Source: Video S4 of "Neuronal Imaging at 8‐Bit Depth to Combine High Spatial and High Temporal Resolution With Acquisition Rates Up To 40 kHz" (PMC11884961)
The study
The authors test whether a fast CMOS camera recording at 8-bit depth, with neighbouring pixels summed offline, can record calcium or voltage signals in mouse brain slices.

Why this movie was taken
It is the fastest test, at 40 kHz. A layer-5 pyramidal neuron in a neocortical slice (C57BL/6j mouse, about 4 weeks old) was filled through a patch pipette with the voltage-sensitive dye JPW1114, and an action potential was evoked by a current pulse in the soma. Top left: greyscale fluorescence of the axon initial segment (reference image). Below: colour map of fractional fluorescence change (ΔF/F0), reporting membrane potential, from 2% (blue) to 8% (dark red); values below 2% and dark pixels are not shown. Right: somatic voltage from the pipette (mV; time bar 1.5 ms). Nine trials averaged, 8 × 8 pixel median filter. Frames 25 µs apart, about 400 µs in all. Scale bar 40 µm. Which end is nearer the soma is not labelled.

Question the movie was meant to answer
How does the membrane potential signal change over time and position along the axon initial segment around a somatically evoked action potential?

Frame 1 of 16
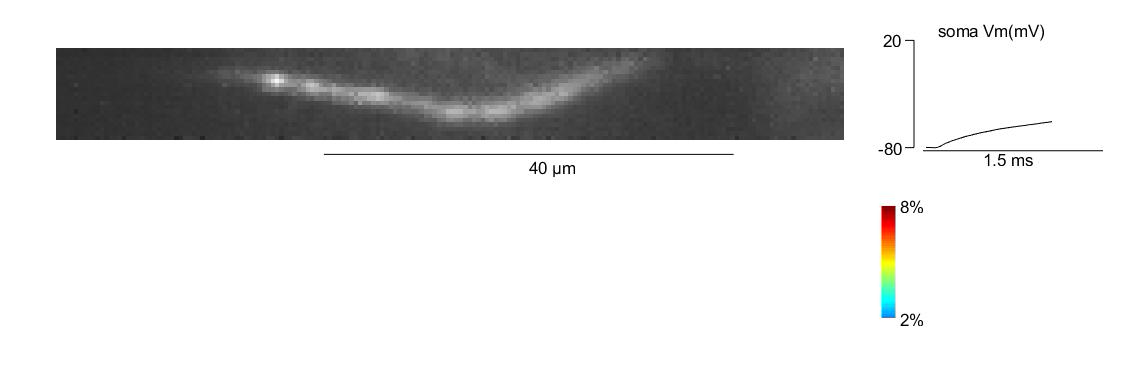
The layer-5 pyramidal neuron is charging toward threshold, and its axon initial segment has not yet fired. The initial segment is the stretch of axon just beyond the soma where, as known from other work, ankyrin-G anchors a dense population of voltage-gated sodium channels, with Nav1.6 enriched distally and Nav1.2 nearer the soma [PMC10014073]. Current injected into the soma spreads passively into this thin process. Once enough sodium channels open, inward current outruns potassium and leak current and the membrane depolarises regeneratively. The spike then travels down the axon and back into the soma. Kv1 and Kv7 channels help set threshold and repolarise the segment [PMC12259577].

JPW1114 sits in the membrane and follows its potential, so the reference image traces about 40 µm of axon; its uneven brightness reflects dye, membrane and focus, not voltage. The experiment asks where and when the fast depolarisation appears along this length.

Now the soma has risen from about −80 to roughly −56 mV over about 1 ms, along a decelerating curve that fits capacitive charging by the current pulse. No part of the axon exceeds the 2% display threshold. The axon is probably depolarised too, but smaller signals are hidden, so this frame cannot show it to be at rest.

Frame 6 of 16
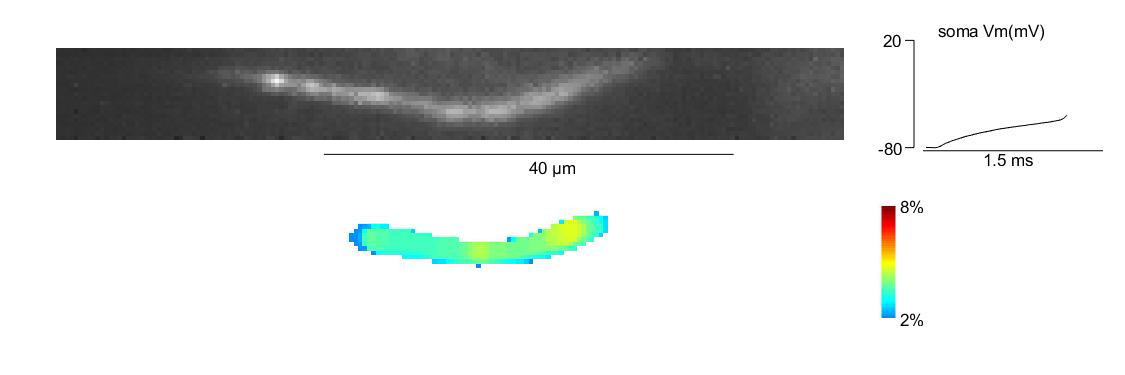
The axon initial segment has begun its regenerative spike, while the soma has covered only about a third of its own rise. Through frame 5 (100 µs) no axonal membrane passed 2%; then, within one 25 µs step, about 25 µm of axon appeared at roughly 3.5–4.7%. The soma crept from about −56 to −54 mV over the first 75 µs, near 20 mV/ms, and then turned upward, reaching about −50 mV at close to 100 mV/ms. Passive spread of such a small somatic change is unlikely to drive this jump, so sodium channels in the axon are probably opening in a self-reinforcing way.

The somatic kink is already visible in frame 5, one frame before the axonal signal appears. This does not mean that the soma fired first, because axonal depolarisation below 2% is hidden. The kink fits axial current flowing back from the axon, whose small membrane area charges faster than the large soma.

Depolarisation is strongest at the bend and along the arm lacking the bright dye spot, and weaker on the other arm. That may mark where sodium current leads, but the difference is about 1%, possibly noise, and the unlabelled polarity prevents calling it distal.

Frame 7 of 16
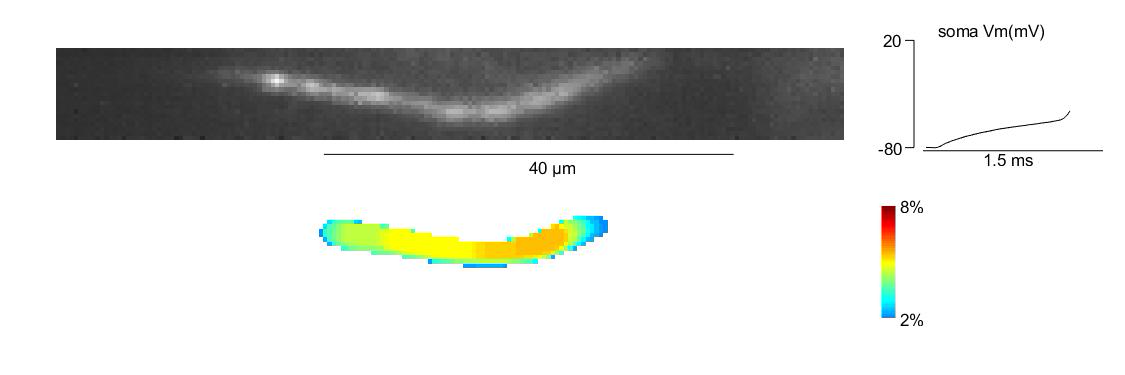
Sodium current is now driving most of the visible initial segment upward. In 25 µs the signal has risen by about 1–1.5% along most of its length, to roughly 5.2–5.5% from the bend into the arm without the bright dye spot, and about 4.4–5% along the other arm. The soma gained only about 4 mV, reaching roughly −46 mV. That steepening, near 150 mV/ms, fits growing axial current from the axon charging the soma's larger capacitance, although somatic sodium channels may be starting to contribute.

The gradient still tilts toward the bend and the arm without the bright spot, but by only about 0.5%, and its peak has moved about 5 µm along that arm while the arm's far end dimmed by nearly 1%. A falling end on a segment that is otherwise rising points to scatter, so the tilt does not identify where sodium channels opened first. The displayed region has lengthened about 3 µm toward the bright spot, which probably marks more membrane crossing 2% rather than a travelling wavefront.

A lag along the segment could in principle be seen at this rate: apparent spike speeds of about 0.3 m/s outward and 0.1 m/s back toward the soma were reported in one mouse layer-5 axon [PMC10014073], which would mean several frames over this length. The noise here hides any such order.

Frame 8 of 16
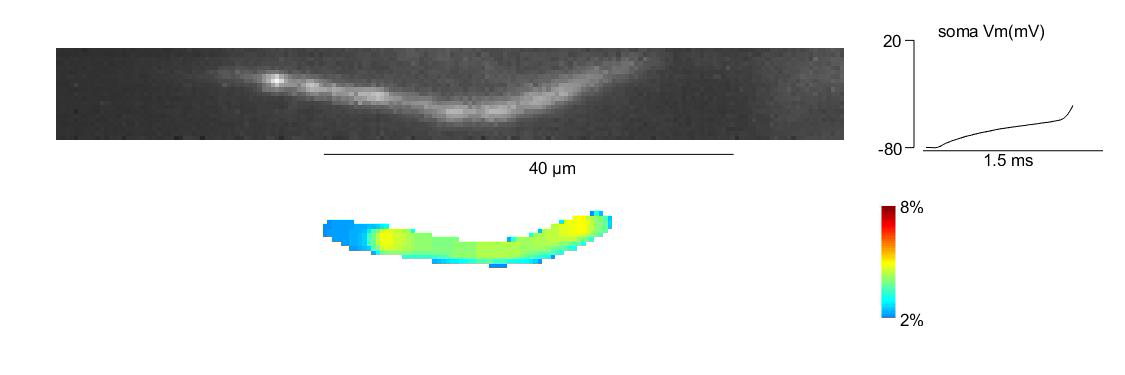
The initial segment is most likely still depolarising, because the soma it feeds is charging faster: it gained about 5 mV in 25 µs, reaching roughly −41 mV at about 200 mV/ms. That acceleration needs more inward current, from the axon, from somatic sodium channels now opening, or both.

The dye signal instead fell over most of the axon, by about 1% around the bend to roughly 4.2%, and by about 2% at the end nearest the bright dye spot, to just above threshold. The far end of the other arm moved the opposite way, rising by up to 1.5%. A real repolarisation is unlikely: Kv1 and Kv7 currents are too slow to reverse the upstroke in one 25 µs step, and losing axonal drive should slow the soma. Residual noise is more probable, smoothed into patches by the median filter.

Both arms now reach about 5% in places, so no initiation site can be assigned yet. Averaged over frames 6 to 8, however, the central axon has held near 4.4% while the soma climbed only from about −50 to −41 mV, so the axon's early depolarisation does not rest on a single noisy frame.

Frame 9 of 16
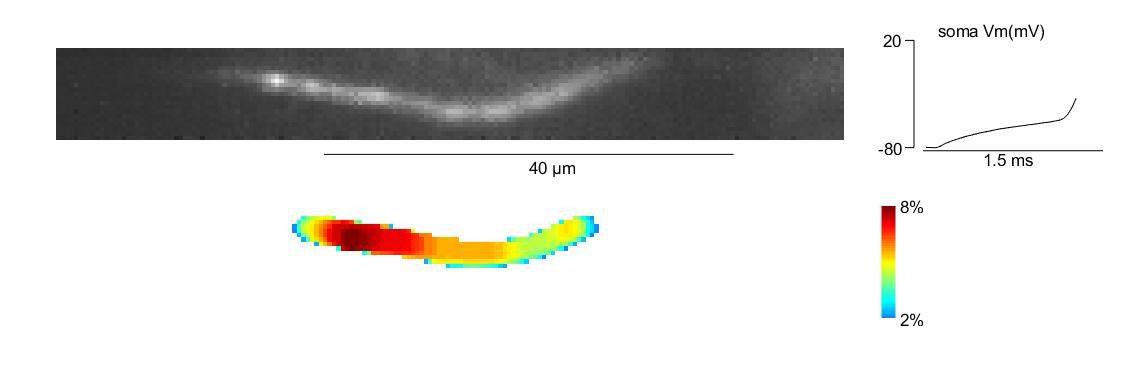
The neuron is in the steep phase of its upstroke, and the central initial segment has risen as a whole, from an average of about 4.3% to 5.6%. The soma gained about 6 mV, to roughly −35 mV, still accelerating, as expected if the axon is feeding it more current. The soma is therefore not yet halfway up its spike when the axon carries this much depolarisation, so the axon leads.

The largest signal is in the arm nearer the bright dye spot. In 25 µs part of that arm has gone from about 2–5% to 7–8%, peaking roughly 13 µm from the bend, while the bend has reached about 5.5%. If the hot arm is distal, dense Nav1.6 could explain such a lead. However, this is the same membrane that dropped by 2% in frame 8, so its signal is especially unsteady, and a difference of more than 3% from the opposite arm would mean several tens of millivolts between two stretches of the same short axon. Noise or uneven ΔF/F0 scaling probably inflates it, and it would need to persist before it could mark an initiation site.

The other arm stayed near 4.5–5%, reversing the tilt seen in frames 6 and 7.

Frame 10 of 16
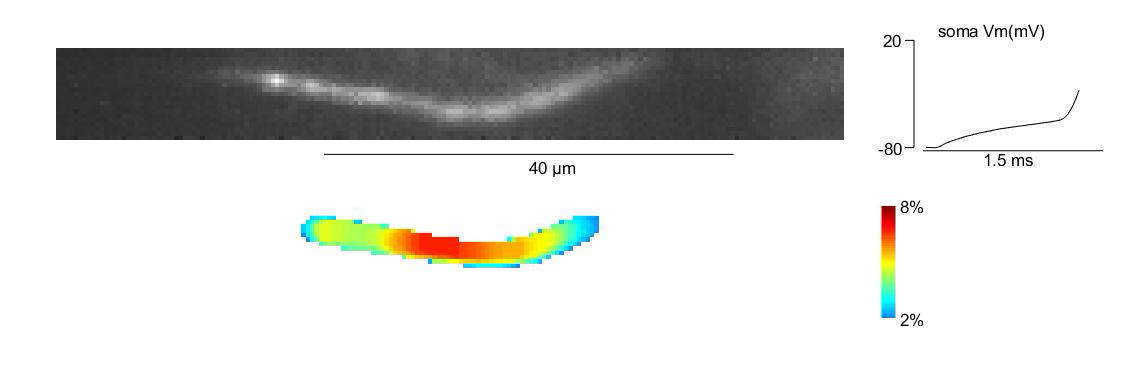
The neuron is still in its upstroke: the soma gained about 8 mV in 25 µs, reaching roughly −26 mV at over 300 mV/ms, its steepest rise so far. Inward current is therefore still growing, probably as somatic sodium channels join the current arriving from the axon.

The axonal hot spot did not persist. The membrane that peaked near 8% about 13 µm from the bend is back to roughly 4.3%, while the strongest signal, about 6.5–7%, now lies nearer the bend. This could suggest a wave moving toward the bend, but the membrane behind it would have to repolarise within 25 µs while the soma accelerates, which potassium current is unlikely to achieve. Noise smoothed into patches is more likely; single-frame scatter can reach 3–4%.

The central axon as a whole held steady, averaging about 5.6% in both frames, and the bend is near 6%, above its 4.3% in frame 8. That better supports a sustained depolarisation there, already large while the soma is only about halfway up. The initiation site and direction of spread remain unresolved.

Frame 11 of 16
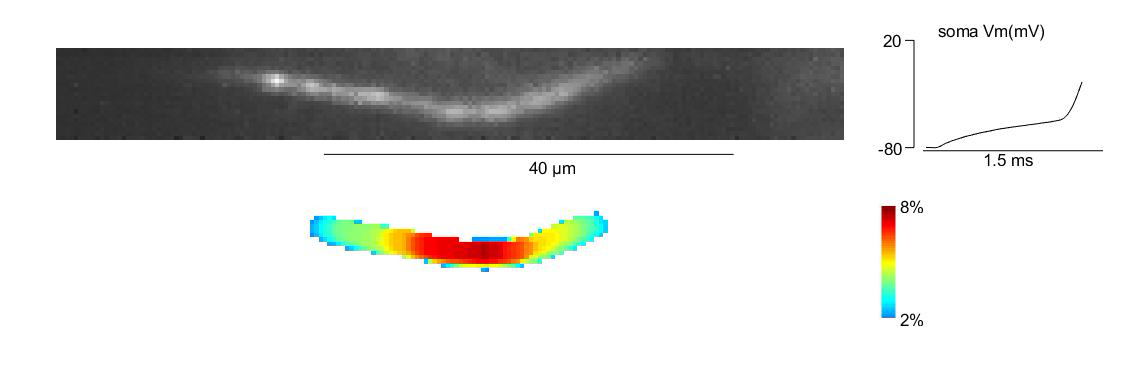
The neuron is still in the upstroke, and the initial segment around the bend is now strongly depolarised. The bend has risen from about 6% to 7.5–8%, continuing a climb from roughly 4.5% in frame 8, and the adjoining membrane toward the bright dye spot holds at about 7%. A rise built over several frames is better evidence of real sodium-driven depolarisation than one jump, though the last step is within the scatter.

The soma gained another 8 mV or so, to roughly −18 mV, at about 320 mV/ms. Its rise is no longer clearly accelerating, but inward current remains large, probably from somatic sodium channels as well as the axon.

The peak has shifted toward the bend since frame 9, but the outer arms stay near 3–5%. Such a steep drop over about 10 µm is unlikely in a compact axon, so noise, filtering or uneven ΔF/F0 scaling probably contributes, and the direction of spread remains unresolved.

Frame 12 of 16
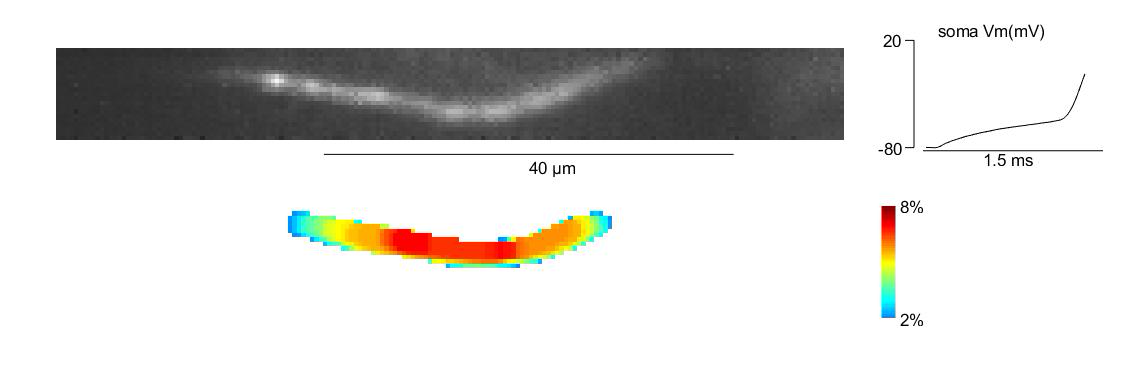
The initial segment is now depolarised more evenly along its visible length, as expected of a short, electrically compact axon well into its spike. Both arms have caught up: the arm without the bright dye spot rose from about 4–5% to 6% over most of its length, and the other arm reached about 5.5–6% before tapering at its end. The bend slipped from 7.5–8% to about 7%, a change within the scatter and not evidence of repolarisation. The flatter profile supports the view that the steep gradients in frame 11 were partly noise. The simultaneous gain on both sides gives no direction of spread.

The soma gained roughly another 7 mV, to about −11 mV, at close to 300 mV/ms. Its upstroke is therefore near its maximum rate, with sodium current still dominating. The axon is probably approaching its peak, where sodium driving force falls, channels inactivate and potassium current grows, but the frames do not yet show a plateau.

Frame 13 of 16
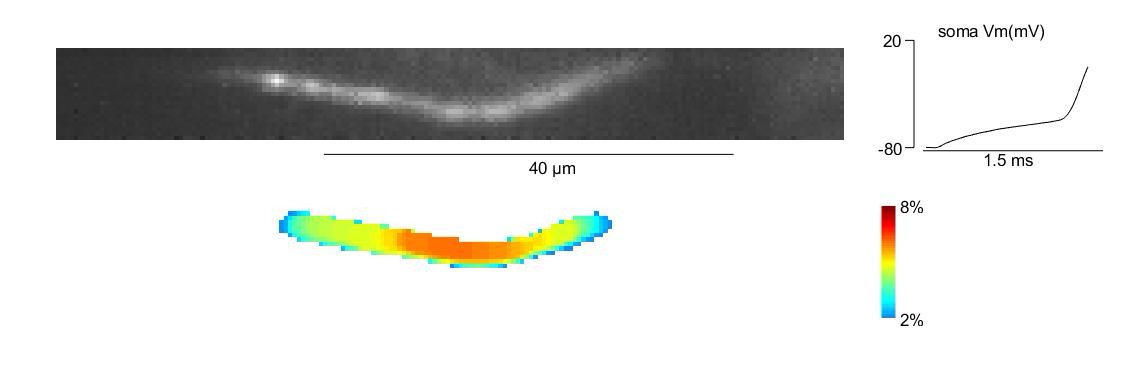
The initial segment may be reaching its peak while the soma is still in its upstroke, but the frames do not settle this. The dye signal fell by about 1% in 25 µs along most of the axon: the bend went from about 7% to 6–6.5%, and both arms now lie mostly near 4.5–5%, with lower ends. The bend has declined for two steps since frame 11, which would fit sodium channels inactivating and potassium current starting to grow. However, a similar fall in frame 8 reversed, so noise, including a fluctuation shared along the axon, explains it equally well. The next frames should tell whether the decline persists.

The soma gained about 7 mV, to roughly −5 mV, at 250–300 mV/ms. Its rise has stopped accelerating but remains steep, so net inward current is still large, probably now mostly through its own sodium channels. The bend still leads both arms, without indicating a direction of spread.

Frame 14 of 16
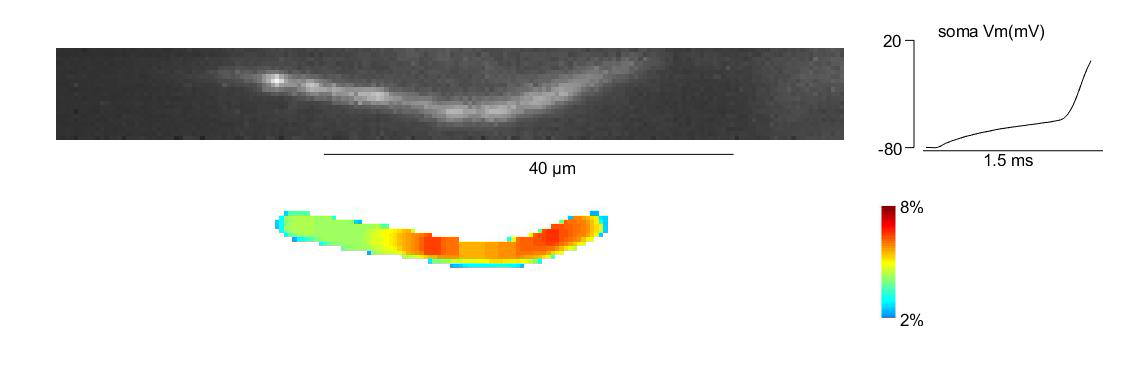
The neuron is in the late part of its upstroke. The soma has reached about 0 mV, but the 6 mV it gained in 25 µs, about 240 mV/ms, is less than the 300 mV/ms or more around frames 10 and 11. Net inward current there has passed its maximum, probably because sodium driving force is shrinking, channels are starting to inactivate and potassium current is growing.

The initial segment remains strongly depolarised, without the general repolarisation that frame 13 hinted at. The main change is in the arm without the bright dye spot, which rose from about 4.3–5% to 6–6.5%. Its outer part averaged only about 4.4% from frame 6 to frame 13 and now has its strongest signal yet, near 6%. A rise of this size is about three times its usual scatter, so late depolarisation of this stretch is possible, although one frame cannot establish it.

A patch on the other side of the bend reached a similar level, the bend itself is near 5.6%, and the outer arm toward the bright spot slipped to about 4.2%. The shared dip in frame 13 was probably mostly noise. The bend has stayed at about 5.5–7.5% since frame 9, which fits an axon near its peak, though its timing remains uncertain.

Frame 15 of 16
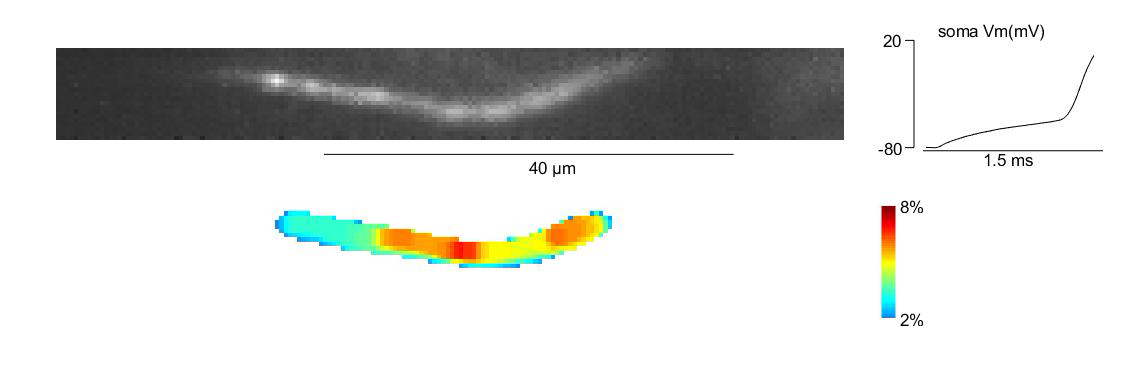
The neuron is nearing the top of its spike: the soma has risen to about +5 mV, but it gained only about 5 mV in 25 µs, near 200 mV/ms. This continues the slowing seen since frame 12, so net inward current is shrinking, yet the soma has not peaked.

The initial segment shows no general repolarisation. A patch at the bend is near 7% and the membrane beside it, toward the bright dye spot, is near 6%, while the start of the other arm has slipped from about 6% to 5%. These changes lie within the scatter. The outer part of that arm holds near 5.8% for a second frame, well above its usual 4.4%, which makes a real late depolarisation there more likely.

The outer membrane toward the bright spot has fallen to about 3.3–3.7%. Early repolarisation, as potassium current grows and sodium channels inactivate, could do this. However, the same membrane was at only about 4% in frame 11, before its brief rise in frame 12, so it has been weak for most of the spike. The signal also changes by about 2% over a few micrometres, so noise smoothed into patches or uneven ΔF/F0 scaling is a more likely explanation.

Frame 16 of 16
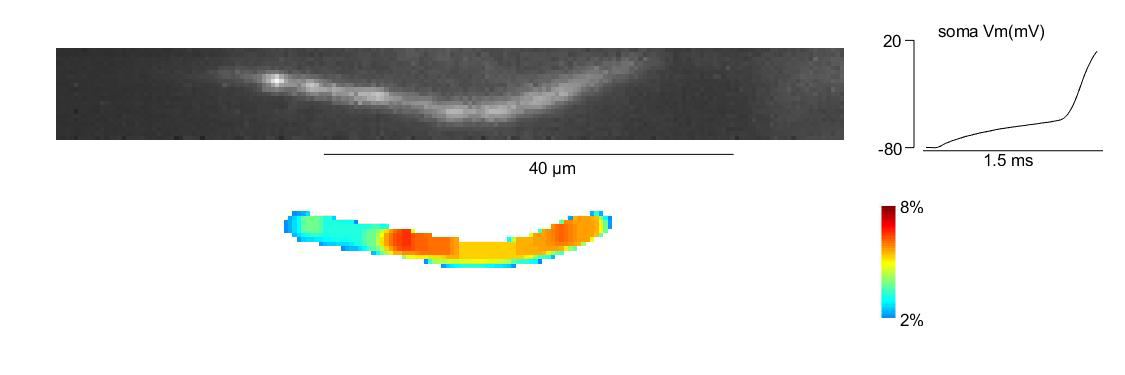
The neuron is close to its spike peak when the movie ends: the soma has reached about +10 mV and gained only about 4 mV in 25 µs, near 150 mV/ms, about half its fastest rate. Net inward current is fading, probably as sodium driving force shrinks, channels inactivate and potassium current grows, but the soma has not yet turned over.

The initial segment remains depolarised, at about 5.3–6.5% from the patch beside the bend into the arm without the bright dye spot. The bend's hot patch fell from about 7% to 5.5% as both flanks rose slightly, all within the scatter. The outer part of the arm without the bright spot is near 5.9% for a third frame, so its higher level since frame 14 is probably real. It arrived while the soma was completing its own rise, as membrane toward the soma would, but polarity is unlabelled. The outer arm toward the bright spot stays near 3.2–3.9%, which may be early repolarisation or simply weak ΔF/F0.

Overall, the axon reached most of its depolarisation before the soma's fast upstroke, supporting initiation in the axon. The exact site is not resolved, direction of spread is hinted at but not established, and repolarisation is not captured.

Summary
A layer-5 pyramidal neuron starts its spike where sodium channels are dense and membrane area is small, in the axon initial segment; current flowing back then helps fire the soma. At 0 µs the soma had charged to about −56 mV, and no axonal signal exceeded 2% through 100 µs (frame 5), although the soma's trace was just turning upward. At 125 µs (frame 6) about 25 µm of axon appeared together at 3.5–4.7%, while the soma was only at −50 mV. Regenerative sodium current in the axon is the probable cause. The central axon averaged about 4.4% over frames 6–8 and 5.6% by 200 µs (frame 9), when the soma was still at −35 mV. The soma then accelerated to about 315 mV/ms near 225–250 µs (frames 10–11), probably as its own sodium channels joined in. The central axonal signal was highest at 250–275 µs (frames 11–12), with 7.5% at the bend, then stayed near 5.5–6%, while the soma slowed to about 150 mV/ms and reached +10 mV. Fading sodium driving force, inactivation and growing potassium current would explain this slowing, but neither compartment clearly repolarised.

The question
Partly answered. In time, the central axon passed half of its later level (about 5.9%) by 125 µs and neared that level by 200 µs; the soma was only halfway up at about 200 µs. The axon therefore leads by roughly 75 µs or more, which supports axonal initiation. The somatic kink precedes the first displayed axonal signal by one frame, but the 2% cut-off hides the axon's foot, so this does not reverse the order; pipette filtering could lengthen the apparent lead. In position, both arms cross threshold in the same frame. Single-frame maxima jump about, by up to 3–4% (frames 8–11), with scatter near 0.9% at each place, so no initiation site can be read from them. Averaged over several frames, the bend and the adjoining arm toward the bright spot are strongest in frames 9–12, whereas the outer part of the other arm stays near 4.4% until frame 13 and then holds near 5.9%. This hints at spread toward that arm but does not establish it. Repolarisation is not captured.

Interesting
First, the axon had about two-thirds of its later typical signal when the soma was only at −50 mV. This suggests a large, brief voltage difference between them, driving the somatic kink, as in models where axonal sodium current is matched by axial current into the soma [PMC5404793]. I am moderately confident, because frames 6–8 together give about three-quarters; paired somatic and axonal recordings, or local TTX on the axon, would test it.

Second, the outer part of the arm without the bright spot may depolarise fully about 100 µs after the bend, alongside the soma. If that arm leads to the soma, this fits back-propagation; an apparent speed near 0.1 m/s was reported in one mouse layer-5 neuron [PMC10014073]. Against it, this stretch was no weaker than the bend in frames 6–8, though passive spread from the soma might explain that. Confidence is low to moderate; identifying the soma's side and averaging more trials would test it.

Third, the outer arm toward the bright dye spot ended weaker, near 3.2–3.9%. It was also weak in most earlier frames, so diluted ΔF/F0 is more likely than early repolarisation. Confidence is low; calibrating each site with slow somatic voltage steps and recording past the peak would distinguish these.

